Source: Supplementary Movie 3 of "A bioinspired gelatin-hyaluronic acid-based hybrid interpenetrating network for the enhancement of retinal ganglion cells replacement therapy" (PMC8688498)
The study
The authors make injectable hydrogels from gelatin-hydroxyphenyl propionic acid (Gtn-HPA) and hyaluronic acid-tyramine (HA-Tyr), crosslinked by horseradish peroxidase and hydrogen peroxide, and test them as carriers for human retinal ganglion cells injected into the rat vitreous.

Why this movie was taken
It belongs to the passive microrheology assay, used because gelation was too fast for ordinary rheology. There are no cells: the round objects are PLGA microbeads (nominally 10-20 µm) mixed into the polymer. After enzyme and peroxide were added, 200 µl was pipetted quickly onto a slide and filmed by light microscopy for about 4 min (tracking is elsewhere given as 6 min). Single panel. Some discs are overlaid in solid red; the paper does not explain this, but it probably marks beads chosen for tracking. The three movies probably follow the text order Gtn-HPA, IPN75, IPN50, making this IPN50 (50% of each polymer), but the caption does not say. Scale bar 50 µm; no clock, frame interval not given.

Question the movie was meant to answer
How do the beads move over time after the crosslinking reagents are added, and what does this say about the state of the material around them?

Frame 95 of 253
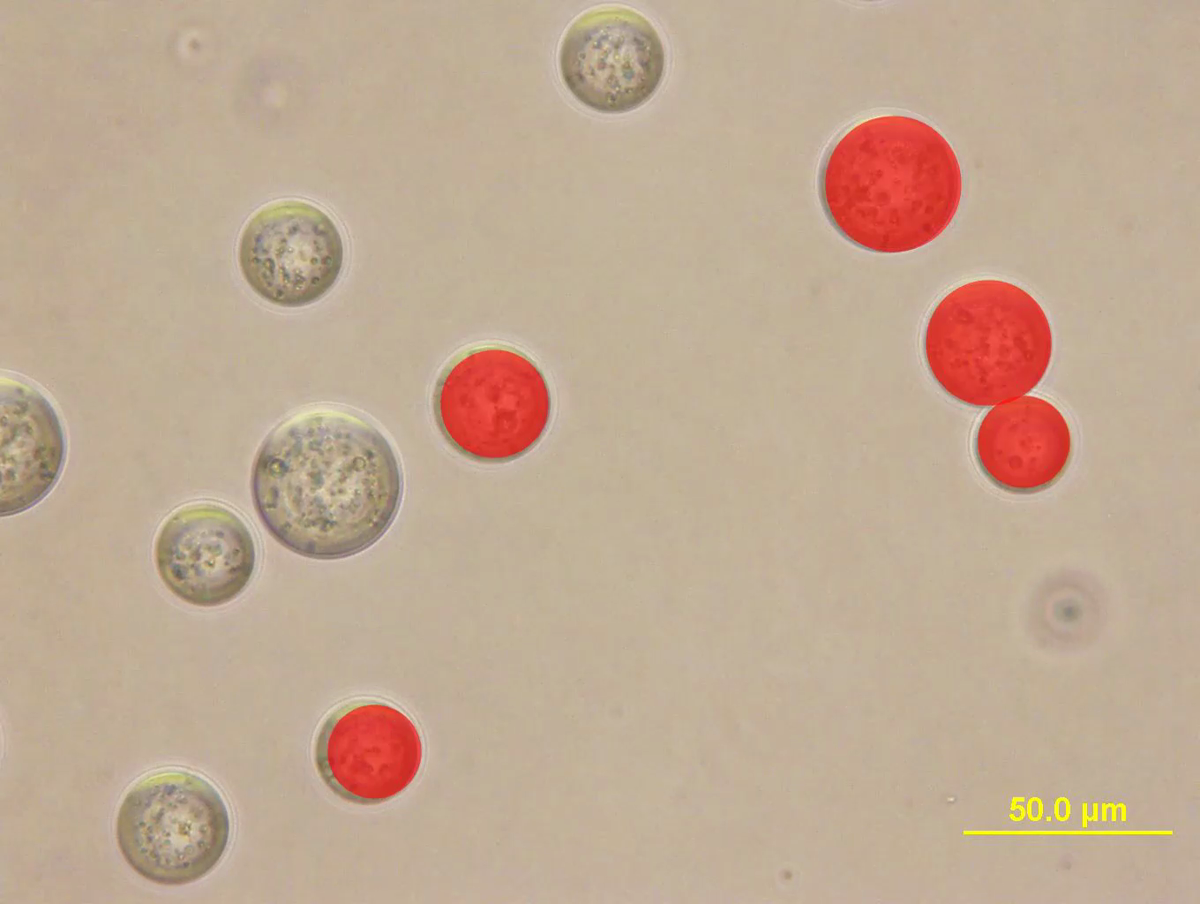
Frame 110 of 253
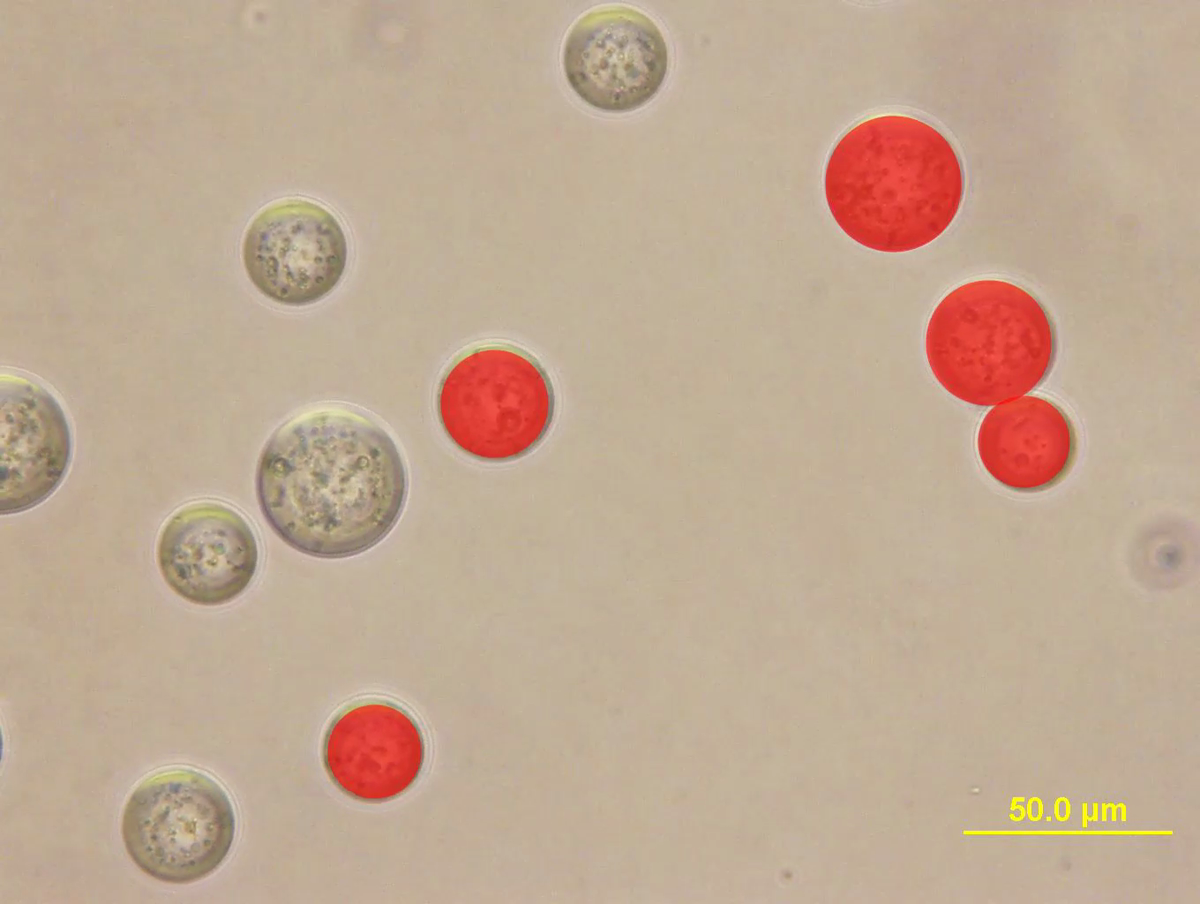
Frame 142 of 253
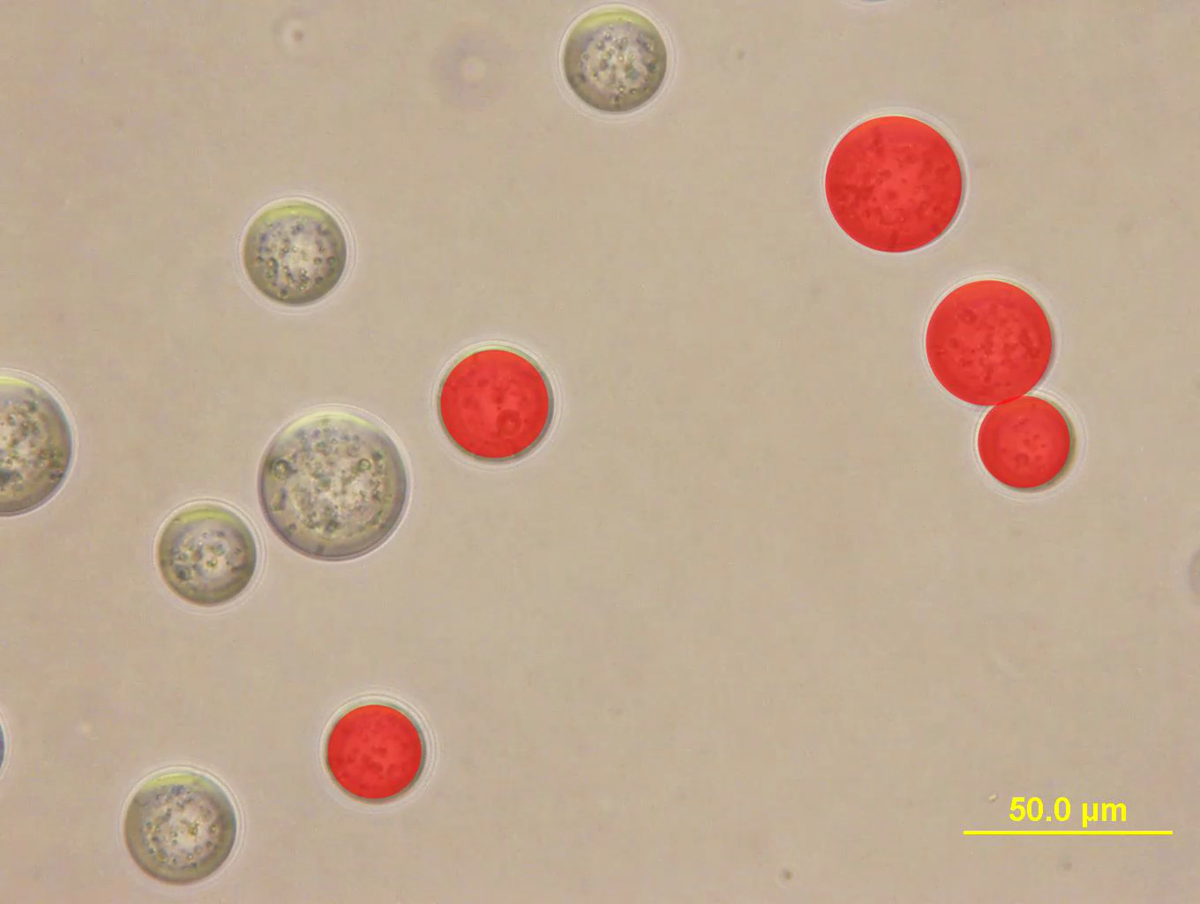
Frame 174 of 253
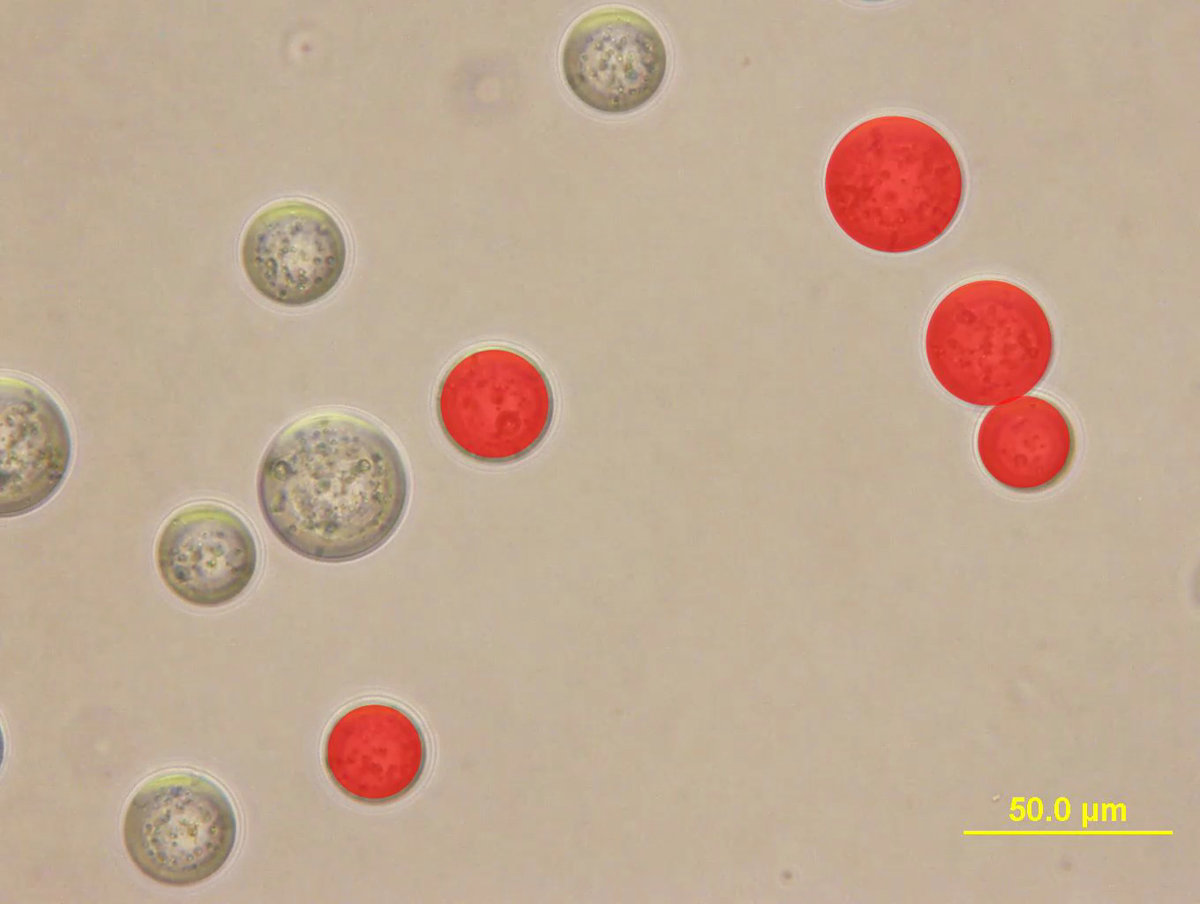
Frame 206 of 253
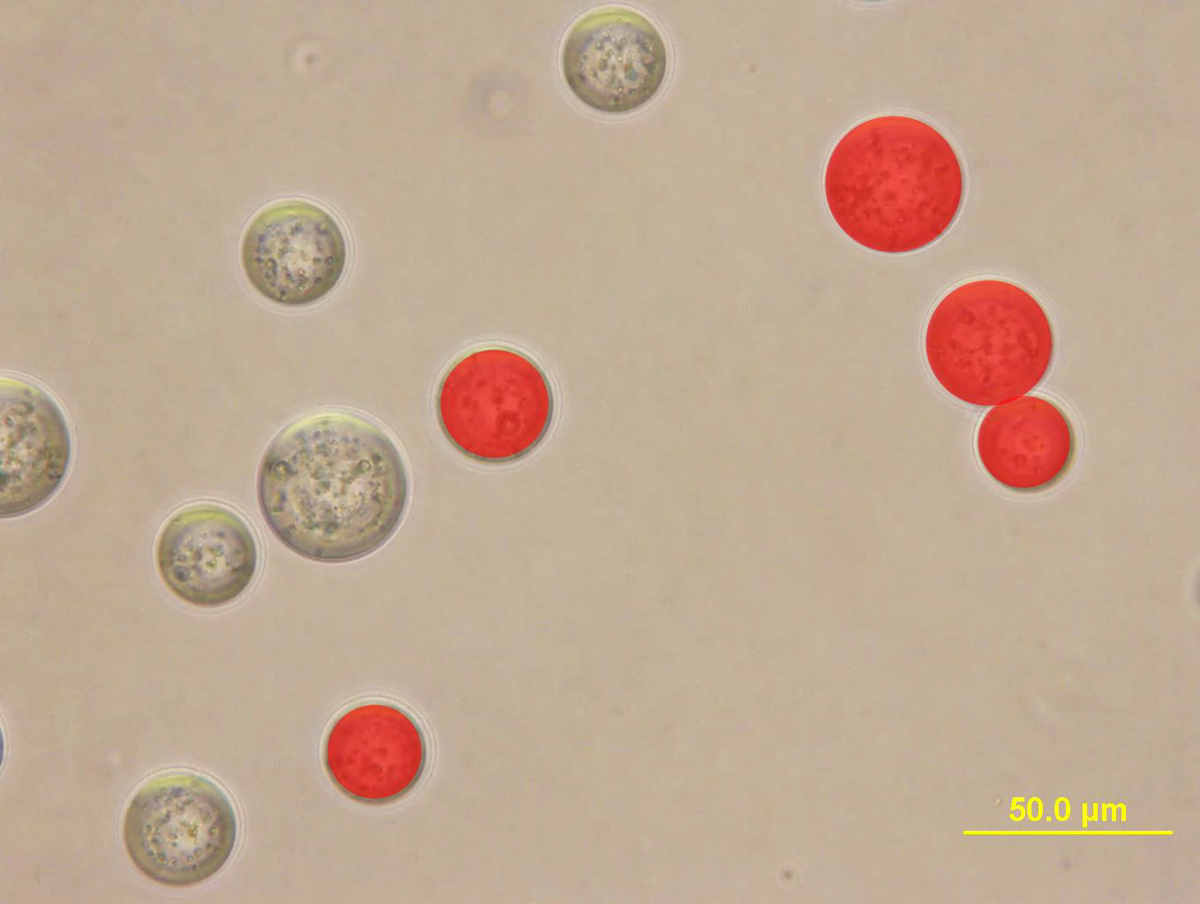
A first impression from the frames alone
From frame 95 the tracking overlay freezes at the beads' later resting positions instead of following the beads. Seen: between frames 94 and 95 the markers jump together by about 1-3 µm while the outlines hardly move, leaving the marker on the settled bead off-centre. The markers then stay fixed. The outlines shift by about 1-2 µm over frames 95-130, and by about frame 137 this bead is nearly concentric with the marker, as it remains to the end. The marker therefore sat where the bead would later rest before the bead got there. Inference: the overlay from frame 95 is probably a single late detection held constant, or is out of step with the video. If these positions entered the displacement analysis, a flat track from frame 95 could be read as gelation although suspended bodies were still thrown tens of micrometres until about frame 126.

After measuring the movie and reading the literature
Tracking markers stop updating before the movie ends
In this gel-setting movie the red discs drawn on the five chosen beads stop updating at frame 95, while the beads keep swaying until about frame 140-160, so the stillness of the discs probably marks the end of the tracking rather than the setting of the gel.

What cannot be tested comes first. There are no raw tracks, unmarked video or time stamps, so whether these markers fed the published curves, and why they froze, is inference.

What is seen. The red discs update every second frame until frame 95, jump 1-3 µm, and never move again: 3 of 3 separately segmented markers, and the overlapping pair as one blob. The jump is not in the beads: 8 of 8 usable tracks, three marked and five unmarked, move about 0.1 px or less. It is also not ordinary scatter: the shared step is 7.5 px, against at most 2.9 px in the preceding updates. The observation is confirmed.

The beads are not still afterwards. All eight sway right, back and right again between frames 96 and 113 and settle by about 140-160. One defocused body crosses about 30 µm. Shared movement, unequal between beads, suggests disturbance or flow of the sample (inference).

The freeze occurs in both other movies, in 10 of 10 markers, from frame 79. The jump does not: the last shared steps are 0.4 and 0.5 px.

What it means. The supplement says particles were tracked for 90 s and videos shown at ten-fold speed; Methods give about 4 min of video and 2 s averaging. At an assumed second per frame, the main overlay ends near 94 s. The simplest account is that tracking ended and the last detection stayed on screen. Against it, the other overlays would end near 78 s, and Methods also mention 6 min.

That the discs marked the later resting places is only partly supported. They end about 2 px from rest, but lie as close at frames 97-98, and two matching tests prefer frames 196-205 and 110-112. A constant lead is not supported on the one sinking bead examined.

A false plateau in the published curve is not supported for IPN50: Fig 1d falls gradually and is above zero beyond 100 s, unless its time axis differs. Supplementary Fig 3c could not be viewed.

A caution: before the freeze, disc steps are 0.24-0.50 µm² per two frames against 0.010-0.021 for the texture of the same three beads. Published values match neither.

Conclusion: a real display artefact in 3 of 3 movies, largely explained by a limited tracking window. Disc stillness should not be read as gelation. Shared drift and tracking error are known concerns; nothing new about the material is shown.

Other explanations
1. The beads stopped at 95 because the gel set. Against: 8 of 8 usable beads keep swinging for about 45-65 frames. Probability <0.02.
2. The video froze or was spliced. Against: frames keep changing and beads move. <0.02.
3. Last jump is ordinary placement scatter. Against: shared step 7.5 px versus an earlier maximum of 2.9. 0.03. It does fit the other two movies, where the last step is ordinary.
4. Overlay constantly ahead of the video. For: the last marker fits the bead well at 97-98. Against: on the one sinking bead earlier markers trail rather than lead (coarse, defocused fit with about 5 px scatter); the step test fits 98 poorly. 0.08.
5. A much later detection held. For: x-jumps of 7.1 and 10.8 px resemble the 94-253 bead shifts of about 6.6 and 8.9 px; the zero-bias test prefers frames 196-205. Against: the step test prefers 110-112, leaves 5.4 px at 253, and the y-jumps do not match the bead shifts. About 0.4, as a form of the best explanation.
6. The freeze produced the published fall to zero. For: zero variance after it; Gtn-HPA points stop near 75 s. Against: plotted IPN50 values remain above zero at 100-150 s; only 5 of n=15-17 beads are marked. 0.1 for IPN50; untestable without raw tracks.

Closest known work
PMC8688498 (source; passages opened): its 90 s window accounts for the overlay ending; held markers and jump not described.
PMC3545843 (passages opened), nearest outside paper: particle-tracking microrheology software that treats shared sample drift and its removal by a reference bead or mean trajectory. Same concern with shared motion; nothing on frozen overlays.
PMC6517517 (passages opened): gelation by multiple particle tracking with equipment calibrated against static and dynamic errors, 30 frames/s. Same kind of assay, different gel and probes.
Savin and Doyle 2005, PMC1305040: not available, seen only in reference lists.
Left as new: only the description of this display fault in these three movies; no new material behaviour.

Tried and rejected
Finding the source frame of the last detection: two tests disagree. Constant lead: noisy halo fit on one bead, no lead found. Duplicated or spliced frames: none found. Camera shift: a fixed speck stays put, which does not exclude stage motion if the dirt is on the optics; unequal bead shifts (2.6-5.4 px over 96-98) argue against a purely rigid shift. Memory failure in a check, redone in a check. Movie 2 bead b: texture track failed before frame 78 (MSD 0.31), not used. Supplementary Fig 3 image: not viewable. My first draft gave placement scatter about 0.2 as the cause of the jump; a check lowered it.

